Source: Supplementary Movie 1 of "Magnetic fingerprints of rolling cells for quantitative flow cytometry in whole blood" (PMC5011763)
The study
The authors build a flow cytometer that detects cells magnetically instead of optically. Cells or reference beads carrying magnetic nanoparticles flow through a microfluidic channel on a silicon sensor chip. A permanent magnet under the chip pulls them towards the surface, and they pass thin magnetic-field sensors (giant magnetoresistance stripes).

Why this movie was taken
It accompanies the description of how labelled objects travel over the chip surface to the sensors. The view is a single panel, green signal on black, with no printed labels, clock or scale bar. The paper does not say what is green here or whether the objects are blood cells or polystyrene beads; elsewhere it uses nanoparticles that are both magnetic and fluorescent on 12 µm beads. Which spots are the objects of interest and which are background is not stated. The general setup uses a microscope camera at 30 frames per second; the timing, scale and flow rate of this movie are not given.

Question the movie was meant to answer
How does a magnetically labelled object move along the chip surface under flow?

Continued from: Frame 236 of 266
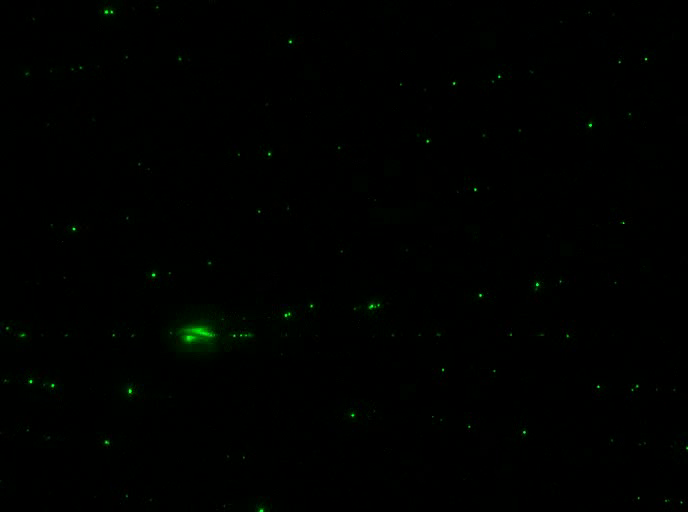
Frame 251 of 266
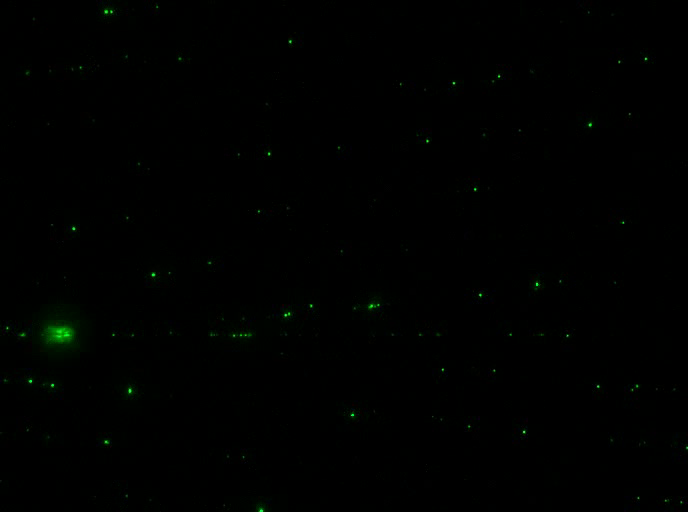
The second labelled object is still driven along the row by drag and is probably still rolling, with no sign of arrest as it nears the exit. It makes three distinct advances, the middle one slightly the longest and all longer than those before the dense stretch, by about a quarter on average. The speed-up is therefore sustained, as it was for the first object along this part of the track, and drag and resistance have found a new balance at the higher pace.

Its oblique strands give way to a compact patch with a bright flank, then to long, tapering bands, then to a short, dimmer, lobed patch. That extended-compact alternation continues the rough half-turn rhythm, but neither kind of face returns exactly, so some wobble or slip, or extra unseen turns, remain possible.

The row particles it has just crossed are unmoved, so most are held more firmly than its passage can overcome. A faint emitter is uncovered where the trailing tip of the earlier strands lay, so stuck particles probably contributed to that face. The bright row particle near the exit still lies ahead, undisturbed.

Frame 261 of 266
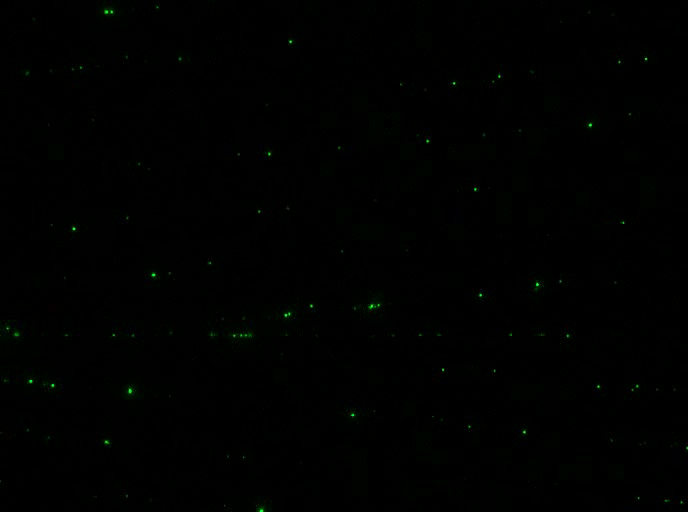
The second labelled object rolls out of view without arresting, so magnet and adhesion again fail to hold it against drag. Judged by its trailing edge, its last measurable advance is about as long as those just before it, so the higher pace probably lasts to the exit. The dim, lobed face gives way to a brighter patch drawn out toward the exit, which continues the rough extended-compact alternation, though the view is cut off.

The long test of the first roller's trace now has a result. The bright row particle near the exit is gone from its place, and a similar emitter sits about a fifth of a label width downstream, while its close neighbour beside the row is unmoved. Probably the same weakly held particle has been nudged a second time, then recaptured at once; exchange for shed label is less likely but possible. My earlier view that it might be firmly recaptured holds against flow, but not against a passing body. Small, repeated shifts could therefore slowly redistribute label along the track.

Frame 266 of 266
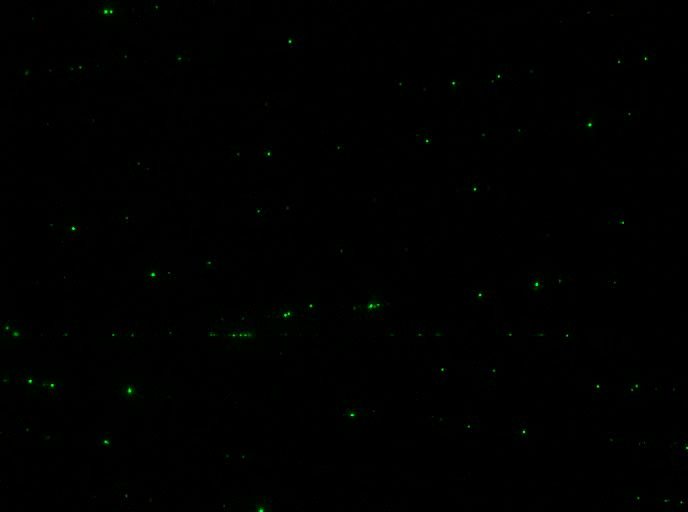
The surface population is at rest again: no labelled object is in transit, and every emitter that can be followed keeps its place apart from a slight jitter shared by the whole field. The row particle near the exit, probably nudged by the second roller, stays exactly where it was left beside its unmoved neighbour. That supports quick recapture, although the interval is short.

Across the movie, two large labelled objects crossed on the same lane without arresting, and both moved faster along its last part, from the dense stretch of the row onward. Their changing label faces, with some spots staying sharp while the body moved, make it probable that drag rolled them along while the magnet held them near the surface. Faint smears that passed several times faster show that flow was running and was quicker away from the surface. Slip, true size and height remain unmeasured, and the images alone do not distinguish cells from beads. The fan of strings closing on the row favours a magnetic guide over a shared inlet streamline as the lane's cause, without proving it.

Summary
A magnet beneath the chip pulls labelled cells or beads to the surface, where drag from the flow carries them toward the sensors and near-wall shear can turn them. No clock is shown, so I give frame numbers. Before frame 25 almost only small stuck emitters were visible, probably label fragments held by adhesion and the magnet. One large labelled object entered at frame 25, travelled along a straight row of these particles and left by frame 106. After a quiet interval (frames 107–160), a second appeared at about frame 171, followed the same lane in the same direction and left by frame 261. Both advanced without arresting while their labels presented changing faces (frames 65 and 220), so I infer rolling. Both sped up at the dense stretch of the row, the first by about half (from frame 81) and the second by about a quarter (from frame 231). Fainter particles passed faster: one close beside the lane (frames 25–81), and two very faint smears away from it moving about four to seven times faster than the rollers (frames 161–175 and 221–235). These show that flow was on and quicker above the surface. Most row particles stayed fixed, but a few reappeared slightly downstream after each passage. New camera images come only about every five movie frames, which hides motion between views.

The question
Largely answered for translation, partly for rotation. Both objects follow one straight surface lane without capture, at a fairly even pace that steps up partway (frames 25–105 and 171–260). Rolling is probable, because a body sliding with fixed orientation would keep one face toward the camera, yet compact patches, strands and streaks alternate (frames 44–65, 81–91 and 186–226). The best evidence is sharp label on a moving body: at frame 88 a spot is as narrow as a stuck emitter, although sliding at that speed should smear it over most of the label's width. This fits a nearly still contact side and a fast top. The paper's own caption for this movie speaks of cell rolling, which agrees and suggests that the objects are cells. Some faces recur after about three label widths, near one circumference, but imperfectly. Sampling is too coarse to exclude extra turns, some slip, or wobble. Height is not shown, so surface contact and the magnet's pull remain inferred.

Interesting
First, both objects speed up at the same place, so the cause probably lies in the track or the flow there. A guide that changes or pulls less strongly, or locally faster flow, are guesses. The speed change is fairly certain. It matters because speed sets the length of the magnetic signal. Imaging the bare chip in the same field and tracking unlabelled beads would separate guide from flow.

Second, two row particles, one near the exit and one in the dense stretch, appear slightly farther downstream after each passage (compare frames 1, 140 and 266), while nearly all other emitters stay. Rollers may ratchet weakly held label along the lane. I am fairly sure of the displacements, less sure each is the same particle; in the dense stretch two may have been packed together. Faster imaging would separate pushing from shedding and replacement.

Third, oblique strings of stuck emitters close on the lane from both sides, much like the converging strips in the study's second movie, where cells run along a central strip. Label caught along magnetic guides would explain both the fan and the shared lane, but no guide is visible here. Both objects also seem to carry label in patches, perhaps clustered antigen or nanoparticle aggregates, which might make the magnetic signal depend on orientation. Overlaying a bright-field view, and pairing confocal images of labelled cells with sensor traces, would test these ideas.

